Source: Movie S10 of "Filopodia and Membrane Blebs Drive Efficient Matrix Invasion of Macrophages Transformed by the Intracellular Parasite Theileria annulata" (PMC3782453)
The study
The authors embed TaH12810 cells, a bovine macrophage line from Holstein calves infected with T. annulata, in three-dimensional matrices. They use live and fixed-cell microscopy to follow cell shape, the actin cytoskeleton, ERM proteins (ezrin, radixin, moesin) and the kinase MAP4K4, which can phosphorylate ERM proteins.

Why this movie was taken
It follows a GFP-tagged protein in living cells in matrigel; Movie S9 is listed as the DIC companion. The marker is unsure: the movie caption says actin-GFP, but the text and a figure legend cite Movies S9 and S10 for EGFP-MAP4K4. Single greyscale panel, brighter meaning more GFP signal. No drug treatment is stated. The caption gives 6 s intervals and 180 min of recording, but the printed clock runs from 2 min to 75 min in the usable frames. Scale bar 10 µm.

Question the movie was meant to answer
Where in the cell is the GFP-tagged protein, and does its distribution change over time while the cell is in matrigel?

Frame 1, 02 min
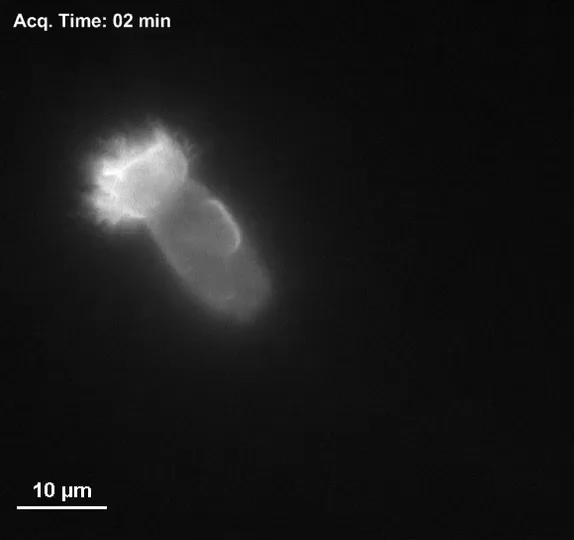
This is a bovine macrophage transformed by *Theileria annulata*, a parasite that lives free in the host cytoplasm and keeps the cell proliferating and invasive. To move through matrigel, such a cell must deform, push out protrusions and contract its actomyosin cortex. ERM proteins tie that cortex to the plasma membrane when phosphorylated, and MAP4K4 is one kinase able to do this. The movie asks where a GFP-tagged protein, either actin or MAP4K4, sits as the cell works in the matrix, and whether it relocates.

The cell is already strongly polarised. Its roughly 30 µm length is split by a waist about 6 µm wide into a spiky end rich in the tagged protein and a smooth, dimmer body. The signal is strongest in ridges and fine projections at the spiky end, as expected for folded, actin-rich membrane, though a cortex-associated kinase could look similar. Extra membrane and thickness there may add to the brightness.

Within the body, the protein also marks a curved band, possibly cortex left at the base of an expanded bleb, or a membrane fold. One frame cannot say which end leads; the spiky end could be an advancing front or a uropod-like rear.

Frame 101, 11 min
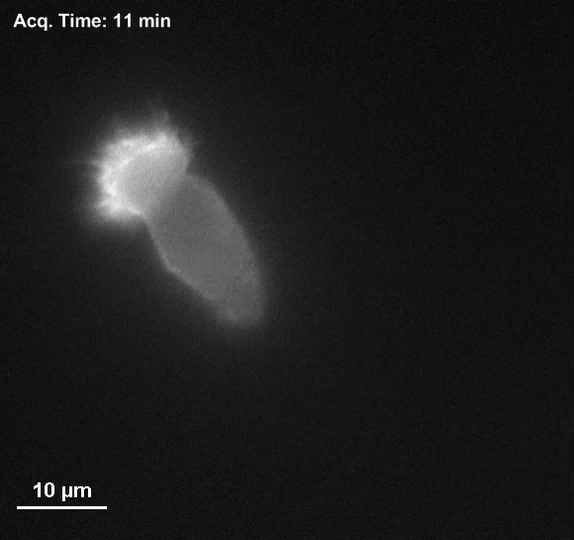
The cell blebs continuously on its smooth body while keeping its two-part polarity. The curved band of tagged protein seen at 2 min is already gone at 3 min, when a bleb about 4 µm wide, lined on one side by the protein, stands on the opposite flank. New bands then form and vanish at 4, 5, 7 and 9–10 min, each bounding the part of the body next to the waist, with dimmer cytoplasm beyond. Images come about 15 s apart and most of these structures last only one or two of them, so the 2 min band was one of many brief events, more likely cortex at a bleb's base than a lasting landmark. At 8 min a rounded bulge 4–5 µm wide stands out from one flank with protein along part of its rim; in the next image it has collapsed to a bright remnant about 2 µm across, and a second bleb soon rises on the opposite flank.

In other blebbing cells, cytoplasm rushes under membrane that has come off its cortex, then RhoA and ezrin help rebuild actin beneath it and the bleb retracts (PMC7817837). The partial rim and its bright, shrinking remnant fit that rebuilding, but cannot separate actin from MAP4K4.

The spiky end stays rich in the protein while its ridges and fine projections remodel. The waist has hardly moved, so this activity has not carried the cell forward, and which end leads remains open.

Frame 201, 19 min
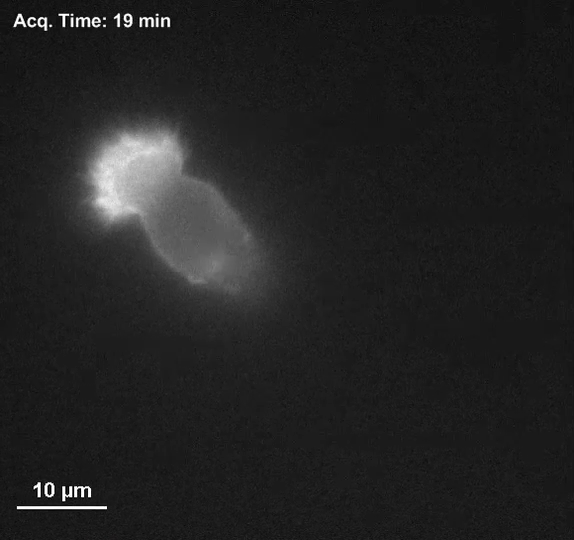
The cell keeps blebbing without moving off: the smooth body extends, bends and retracts about the waist, while the spiky end remodels in place and stays richest in the tagged protein. The waist shifts by less than about 1 µm, so cortical activity still gives no clear net movement, perhaps because the spiky end is anchored or the matrix confines the cell.

At 11 min a bright band again curves along one flank. On the far part of the body, a round structure roughly 2 µm across appears at 12 min and is gone by 13 min; it could be a small bleb seen face-on or an internal vesicle. By 14 min a tapered, dim lobe lies beyond a round, protein-edged part of the body about 10 µm across, which holds the nucleus in the DIC companion. Cytoplasm pushed past the cortex around the nuclear region would give this outline. At 15 min the protein forms small looped folds on the far flank, and around 17 min the whole far pole bends several micrometres toward one side.

Small patches of protein recur along the inner flank of that bend and by 19 min border a diffuse band with a dimmer lobe beyond. Successive short-lived remnants of old cortex at the base of new blebs would explain this better than one patch travelling along the flank, although the tip is out of focus.

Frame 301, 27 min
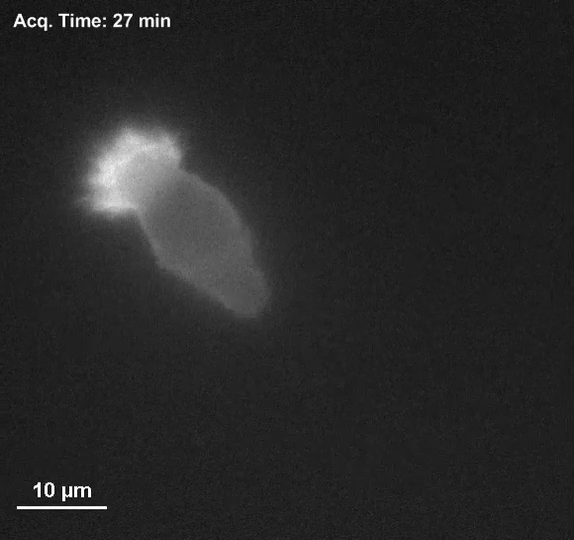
The body repeatedly pushes out its far pole, opposite the spiky end, and now holds a tapered extension there. At 19, 23 and 26 min a dim lobe lies beyond small patches of tagged protein on one flank or the other. By 25 and 27 min the patches have faded and the outline is more continuous. This recurrence strengthens the bleb reading: pressure probably drives cytoplasm past a weakened cortex, leaving protein-rich remnants at the lobe's base until they disassemble. Membrane folds remain possible.

The pole now ends in a blunt tip about 3–4 µm wide, roughly 1–2 µm farther from the waist than at 19 min; much of this gain is the dim lobe of 19 min becoming a sharper, better-filled end rather than new length. One flank has straightened to a corner, perhaps under cortical tension or matrix constraint.

The spiky end keeps most of the protein while its projections remodel, and the waist barely moves. The cell therefore stretches without clearly migrating, consistent with an anchored spiky end, though attachment itself is not visible.

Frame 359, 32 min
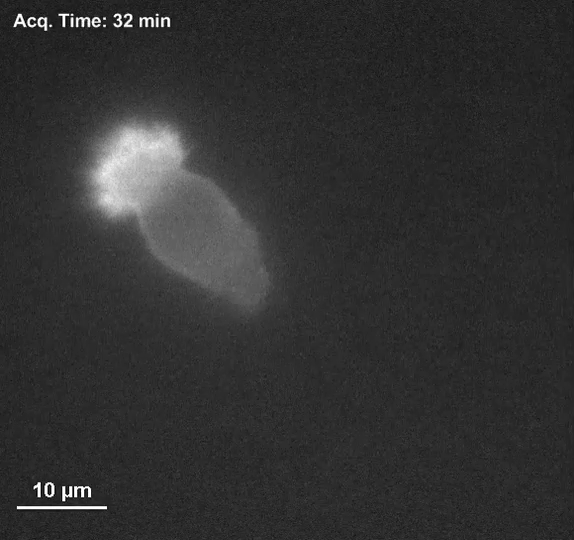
The cell is cycling its far pole through contraction and re-expansion rather than lengthening further. At 29 min the blunt tip gives way to a scalloped margin with two small corners, as if the cortex were pulling the membrane in unevenly. The pole is tapered again at 30 min, and late in minute 31 a dim lobe lies beyond a small patch of tagged protein, repeating the pattern seen earlier. Retraction by myosin followed by a new pressure-driven bleb would explain this order, though neither myosin nor pressure is visible here. By 32 min the tip is about where it was at 27 min, so the cycle gave no net gain.

The flank corner seen at 27 min has relaxed into a curve, which makes a fixed matrix obstacle there less likely.

The spiky end remains richest in the protein. One projection beside the waist lengthens around 30–31 min and then shortens, and the outline becomes more compact, perhaps partly through softer focus. With the waist still in place, the protein is rearranging locally within a stable polarity.

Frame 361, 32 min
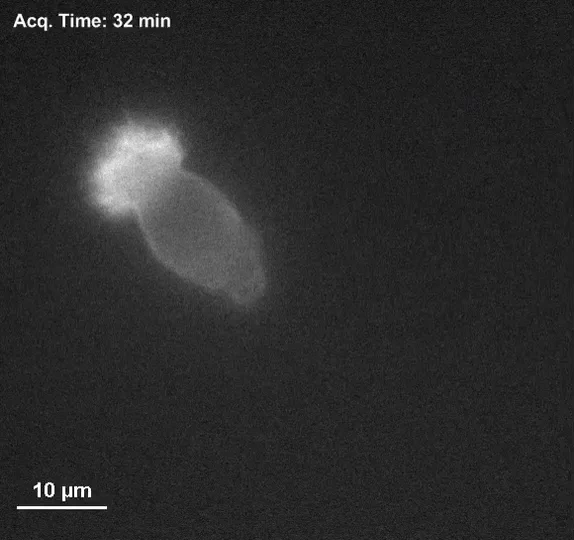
Within less than a minute the cell has smoothed the far part of its body while keeping the same polarity. The uneven flank near the tip is now an even curve, and the tip sits about half a micrometre closer to the waist. On the opposite flank, a shallow notch sets off a rounded tip about 3 µm wide. The tagged protein now outlines both flanks as a thin, nearly continuous rim, without the patches that bordered earlier lobes. This would fit a cortex that has re-formed after the last bleb and is pulling the membrane taut. However, the body has come into sharper focus as the spiky end softened, so the clearer rim need not mean new recruitment.

The spiky end is still by far the richest in protein. A faint projection, roughly 1–2 µm long, now stands out from its outer margin, so local remodelling probably continues there, although focus may also have revealed it. The waist holds its place, and the cell has not migrated.

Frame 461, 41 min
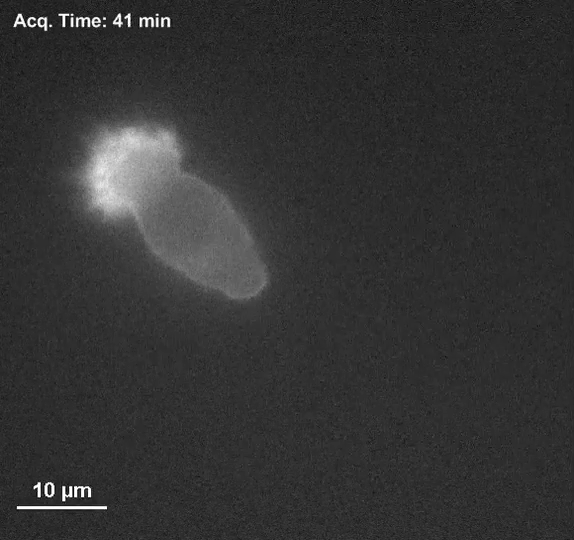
The cell has completed another cycle at its far pole, and this time the new tip ends up lined by the tagged protein. At 34 min the pole was uneven, with a small protein-rich spot just inside it. By 35 min it tapered about 1 µm farther out, past a patch on one flank, much like the earlier blebs. At 37 min one flank near the pole stepped outward in an angular bulge without a protein rim, and within about half a minute it was smooth again. From 38 min the protein traced a distinct rim around the rounded tip. At 39 min indentations set the tip off from the body; by 41 min these have largely smoothed, leaving a blunt end about 4 µm wide with its rim intact. Actin cortex reassembling beneath bleb membrane would explain this order, as would a kinase recruited to that cortex, although sharper focus adds to the rim's clarity.

The spiky end stays richest in protein, now more clearly as a crescent along its outer margin, with a dimmer interior toward the waist. The waist has barely moved, so the cell is still reshaping more than travelling.

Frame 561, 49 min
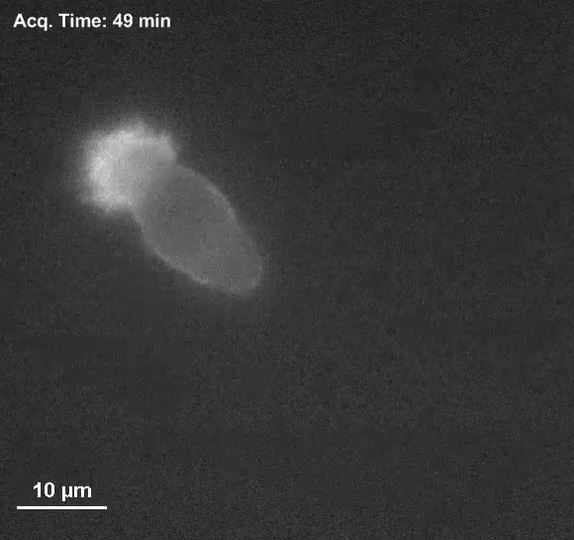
The cell goes through a further round of blebbing on its far body and then restores a continuous cortex. By 42 min the tip is pinched into a lobe about 3 µm wide, while the tagged protein forms an inward-curving band along one flank with dim cytoplasm outside it. By 43 min that dim bulge extends along the flank. This is a clear sign of membrane lifting off and leaving old cortex behind, although an overlapping fold could look similar.

The band is gone by 45 min, and the tip's protein-rich rim has faded too. The far pole bends and stretches around 46 min, then broadens by 48 min, its edge dim and partly out of focus. By 49 min a thin rim again follows both flanks around a blunt tip, consistent with cortex reassembly. The rim is therefore temporary, renewed between expansions.

The spiky end keeps its protein-rich crescent throughout, so local turnover in the body does not disturb the cell's overall polarity. The waist creeps roughly half a micrometre toward the spiky end relative to fine matrix features in the DIC companion, close to the limit of measurement, so any migration is very slow.

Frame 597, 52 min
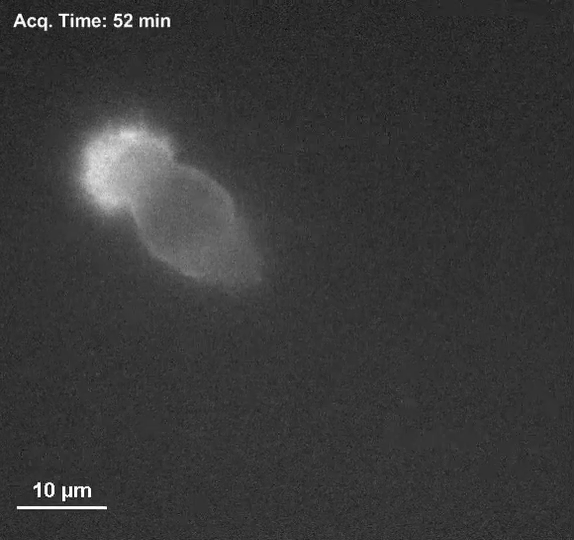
The cell has started another bleb-like cycle at its far pole, this time with the cortex apparently drawing inward while the tip holds its place. Around 50 min the tip tapers and its thin rim of tagged protein fades. One flank then bends at a corner, and by 52 min the protein-lined part of the body is shorter and rounder. Beyond it, a dim, poorly rimmed lobe fills roughly the outer 6 µm. The tip lies about where it was at 49 min, so the cell has not lengthened.

Probably the cortex detached near the pole and contracted toward the waist, leaving weakly supported membrane ahead of it. Loss of cortex at the tip alone, or the tip tilting out of focus, could also contribute.

The spiky end rounds up as projections on its margin shorten or blur, but it keeps its protein-rich crescent. The waist stays put, so polarity persists without migration. Either actin or cortex-bound MAP4K4 could still give this pattern.

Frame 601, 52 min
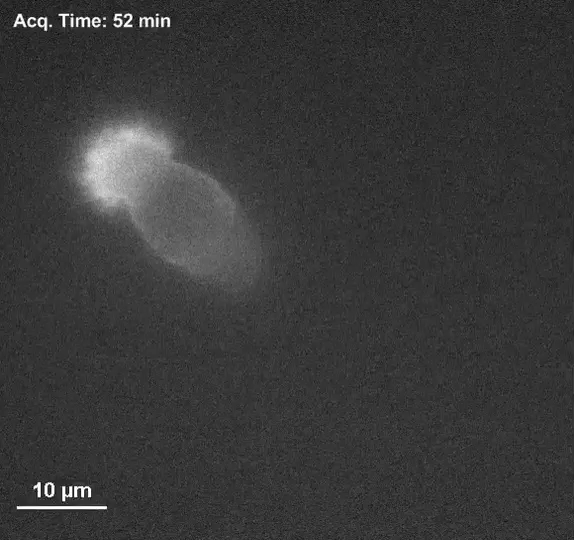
The cell is filling out the weakly supported membrane at its far pole within less than a minute. The dim lobe has changed from a tapered, nearly straight-sided tip to a broad, rounded one. It now bulges outside the flank corner, while a faint edge of tagged protein bends inward from that corner inside the lobe. This strengthens the idea that membrane has lifted away from old cortex, since a tilting tip alone would not readily put dim cytoplasm outside that edge. Such fast swelling fits pressure-driven inflow, known from blebs in other cells, although a focus change may exaggerate it. The lobe has no distinct protein rim yet, so cortex has probably not re-formed there.

The tip gains little length, so the lobe mainly widens. The spiky end keeps its protein-rich crescent, with fine projections somewhat clearer. The waist shifts by only about half a micrometre, which could be drift, so migration has not begun.

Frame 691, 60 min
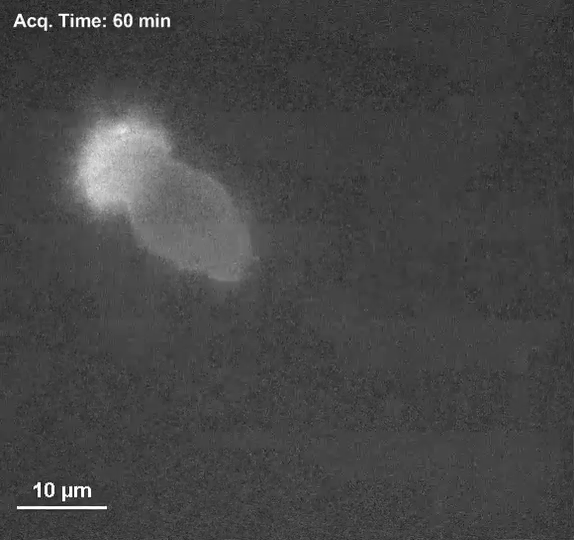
The cell rebuilds cortex around the lobe that swelled at 52 min, then goes through another bleb-like cycle and ends with a body of nearly the same length. By 54 min the tagged protein lines the rounded tip as a thin rim, with a notch on one flank. Recovery within about two minutes fits bleb cortex reassembly in other cells, though sharper focus helps reveal the rim. The tip turns angular at 55 min, and at 56 min a dim lobe again lies beyond a protein-lined flank; by 57 min the pole is broad and smooth.

Around 58–59 min one flank draws into a corner with a straight edge running to the tip and a small protein-rich patch along it, then largely relaxes by 60 min. This brief angularity suggests uneven cortical tension, with cortex gathered where the edge is pulled straight. The pole now ends in a small, protein-edged ledge only about half a micrometre closer to the waist than at 52 min, so any retraction is slight.

The spiky end keeps most of the protein. Its projections stand out at 56 min, then soften, and a small protein-rich spot appears near its outer margin. With the waist nearly fixed, the cell is reshaping rather than travelling.

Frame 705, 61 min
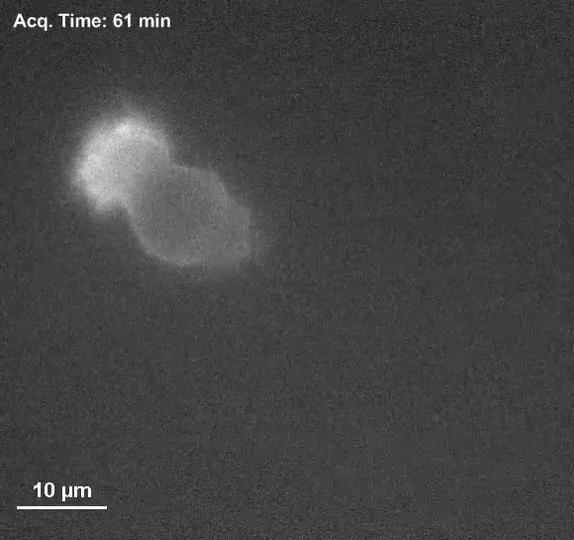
The cell draws in one side of its far pole while the other side bulges, so the body rounds up rather than simply shortening. The ledge goes first as one flank straightens to a corner, and that flank then indents. In the direction the tip pointed at 60 min, the margin now lies about 1.5–2 µm closer to the waist, but beyond the indentation a dim, angular lobe about 3 µm deep reaches roughly 1 µm farther out than before. The body's longest reach and the cell's outline area hardly change. The opposite flank, next to the retreating side, carries a clearer rim of tagged protein. Uneven cortical contraction would explain this: the protein-lined cortex pulls inward, probably by myosin, and cytoplasm shifts under the less-supported membrane. Tilt could exaggerate the change.

The spiky end keeps its crescent, now more distinct from its dimmer interior, partly through focus. The waist notch deepens on one side, but the spiky end stays put, so the cell has reshaped its body without migrating.

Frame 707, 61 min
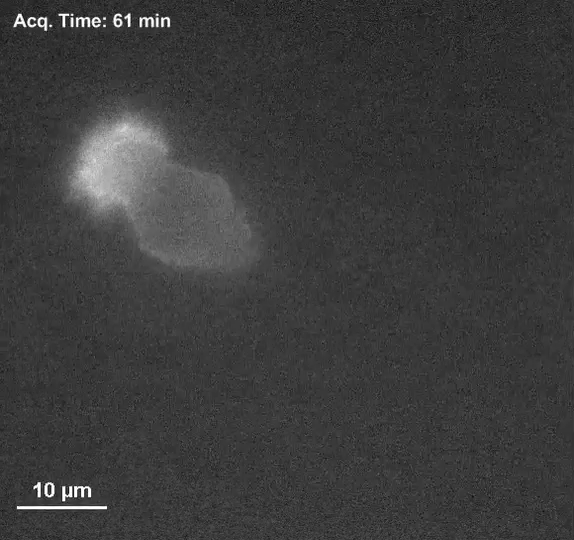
The cell reverses that lean within a single image interval of about 15 s: the side of the pole that had drawn in pushes out again by roughly 1 µm, while the lobe side pulls back by about as much and the flank indentation largely fills into a sloping edge. The angular lobe is replaced by a tapered end, with dim cytoplasm lying beyond a faint edge of tagged protein on that flank. Such a fast exchange between the two sides fits cytoplasm being driven under pressure from where the cortex tightens to where it yields, although the soft focus at the tip limits the measurement.

The opposite flank loses its smooth curve and clear rim, becoming flatter with a corner nearer the waist. Cortical tension is probably being redistributed around the body, but a tilt of the cell could also weaken the rim.

The spiky end keeps its crescent, while its margin beside the waist remodels into a blurred fringe. The waist stays nearly fixed, so the cell is again reshaping without migrating.

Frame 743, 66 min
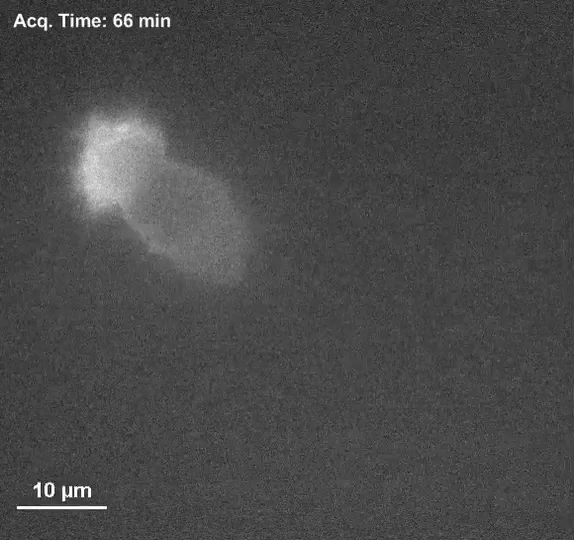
The cell swings its far pole sideways about the waist, bending its body without lengthening it. First, around 62 min, the tagged protein collects in a small patch at the tip and then traces a rim around it, while the flanks turn uneven, as expected if cortex re-forms on the newly extended membrane. By 64 min the rim has faded and the body is a smooth oval leaning to one side. By 66 min the pole lies about 3 µm to the other side of its 64 min position, at much the same distance from the waist; most of this swing happens late in the interval, between successive images. The flank on the inside of the bend is now straight, with a small protein-rich patch midway and dim cytoplasm beyond. Cortical contraction along that flank, with bleb-like expansion past the patch, would explain the bend, although fading signal against the background weakens the rims.

The spiky end loses a pointed projection beside the waist after 62 min and shows another at its opposite outer corner at 65 min, which shortens by 66 min. It keeps its crescent and the waist stays nearly fixed, so the cell reorients its body without migrating.

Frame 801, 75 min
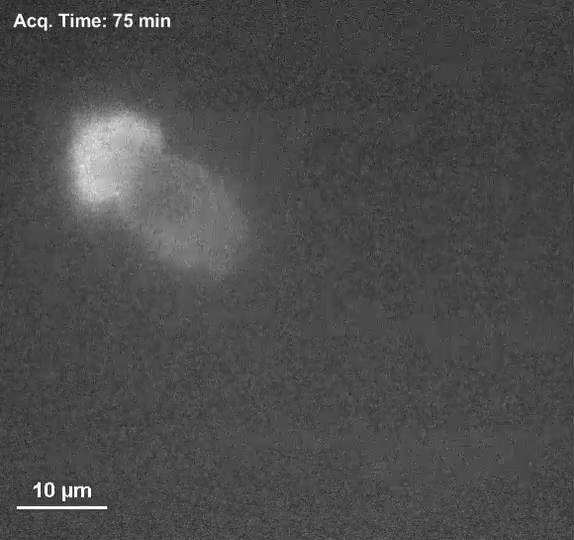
The cell keeps reshaping its far body while creeping slowly toward its spiky end. By 67 min the patch on the inner flank is gone and that side has rounded, so the straight edge seen at 66 min was a brief tension state. The tagged protein collects in a short arc just inside the tip at 69 min, probably local cortex rebuilding or folding, and is lost by 71 min. A dim, angular lobe follows at 72 min, then a rounded pole at 74 min. By 75 min the tip lies only about half a micrometre closer to the waist than at 66 min.

The spiky end remodels its projections: one rises from its outer margin at 67 min, and another lengthens beside the waist by 74 min. At 75 min it looks compact and evenly bright, its crescent and the waist notch blurred, largely through focus loss and a fading signal, since the DIC companion still shows a fringe of projections there.

Over the recording, then, the protein stays concentrated at one pole while redistributing briefly along the body's cortex. The waist ends about 2–2.5 µm closer to the spiky side than it began, relative to nearby matrix features in the DIC companion, so that end is more probably a slow front than a uropod-like rear. The pattern fits either actin or cortex-bound MAP4K4.

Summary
This *Theileria*-transformed macrophage keeps two cortical domains: a spiky end rich in the tagged protein and a smoother, dimmer body that repeatedly blebs. Images come about 15 s apart until about 62 min and then about 30 s apart, and many blebs last only one or two of them. In the first 17 min, round blebs 4–5 µm wide appear on both flanks (3 and 8 min), and protein-rich bands across the body come and go. Later the activity is mainly at the far pole, where dim lobes form beyond protein-lined edges and a thin rim later surrounds the tip, as at 41, 49 and 54 min. Pressure-driven blebbing followed by cortex rebuilding and contraction probably explains this. At 52 min a lobe rounds out in about half a minute; around 61 min one side of the pole draws in while the other bulges, then both reverse; by 66 min the pole has swung about 3 µm sideways.

The waist and spiky end hold nearly still from minute to minute, but between 2 and 75 min they move about 4 µm toward the spiky side. Fine matrix features in the DIC companion move about 1.5 µm the same way, leaving about 2–2.5 µm of real movement. Polarity never reverses.

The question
The movie answers this partly. The tagged protein is concentrated at the spiky end in every frame, first in ridges and projections (2 min), later as a crescent along its outer margin (49 and 61 min). A weaker, diffuse pool fills the body, with transient enrichment along its cortex: bands at 2–10 min, the continuous rim at 49 min and the one-sided rim at 61 min. The distribution therefore changes locally within seconds to minutes, while the overall asymmetry persists. Without a membrane or volume marker, true enrichment cannot be separated fully from folded membrane or thickness. The background rises because the display is rescaled as the signal fades, so absolute brightness cannot be compared over time and late rims are hard to see. The movie cannot tell actin from MAP4K4: another cell in the paper's actin-GFP movie also shows a bright spiky end and a dim body, and MAP4K4 has been reported at the leading edge of matrix-invading *Theileria*-infected cells (PMC3953445).

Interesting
1. The cell creeps toward its spiky end by about 2–2.5 µm relative to nearby matrix, which favours that end as a slow front over a uropod. Moderate confidence: the matrix itself moves, more near the cell than far away, which could be drift or pulling. Beads in the matrigel would separate the two.

2. Blebs form on the body but not recognisably at the spiky end, and they calm down: image-to-image change in the far body falls by about 40% between the first 10 min and 52–61 min in the DIC companion, against about 20% at the spiky end. Stronger membrane–cortex attachment at the spiky end could confine blebbing to the weaker cortex, and that cortex may stabilise with time. The pattern is fairly certain, its cause a guess. In the paper's ezrin-YFP movie, a rounder cell carries ezrin both at its spiky end and as a rim round the body, so lack of ezrin is not a general explanation. Imaging actin and phosphorylated ERM together, with MAP4K4 or myosin inhibition, would test it.

3. The asymmetry seems to grow early: the spiky end is about 1.8 times as bright as the body at 2 min and about 2.4 times by 30 min, then steady. Protein may move to that end, or the body may thin or bleach differently. Low to moderate confidence, because the display is rescaled. The spiky end's fine projections fade in this channel, but DIC still shows a fringe of them at 75 min, so fading signal and focus account for much of that change. Ratio imaging against a volume dye would settle it.

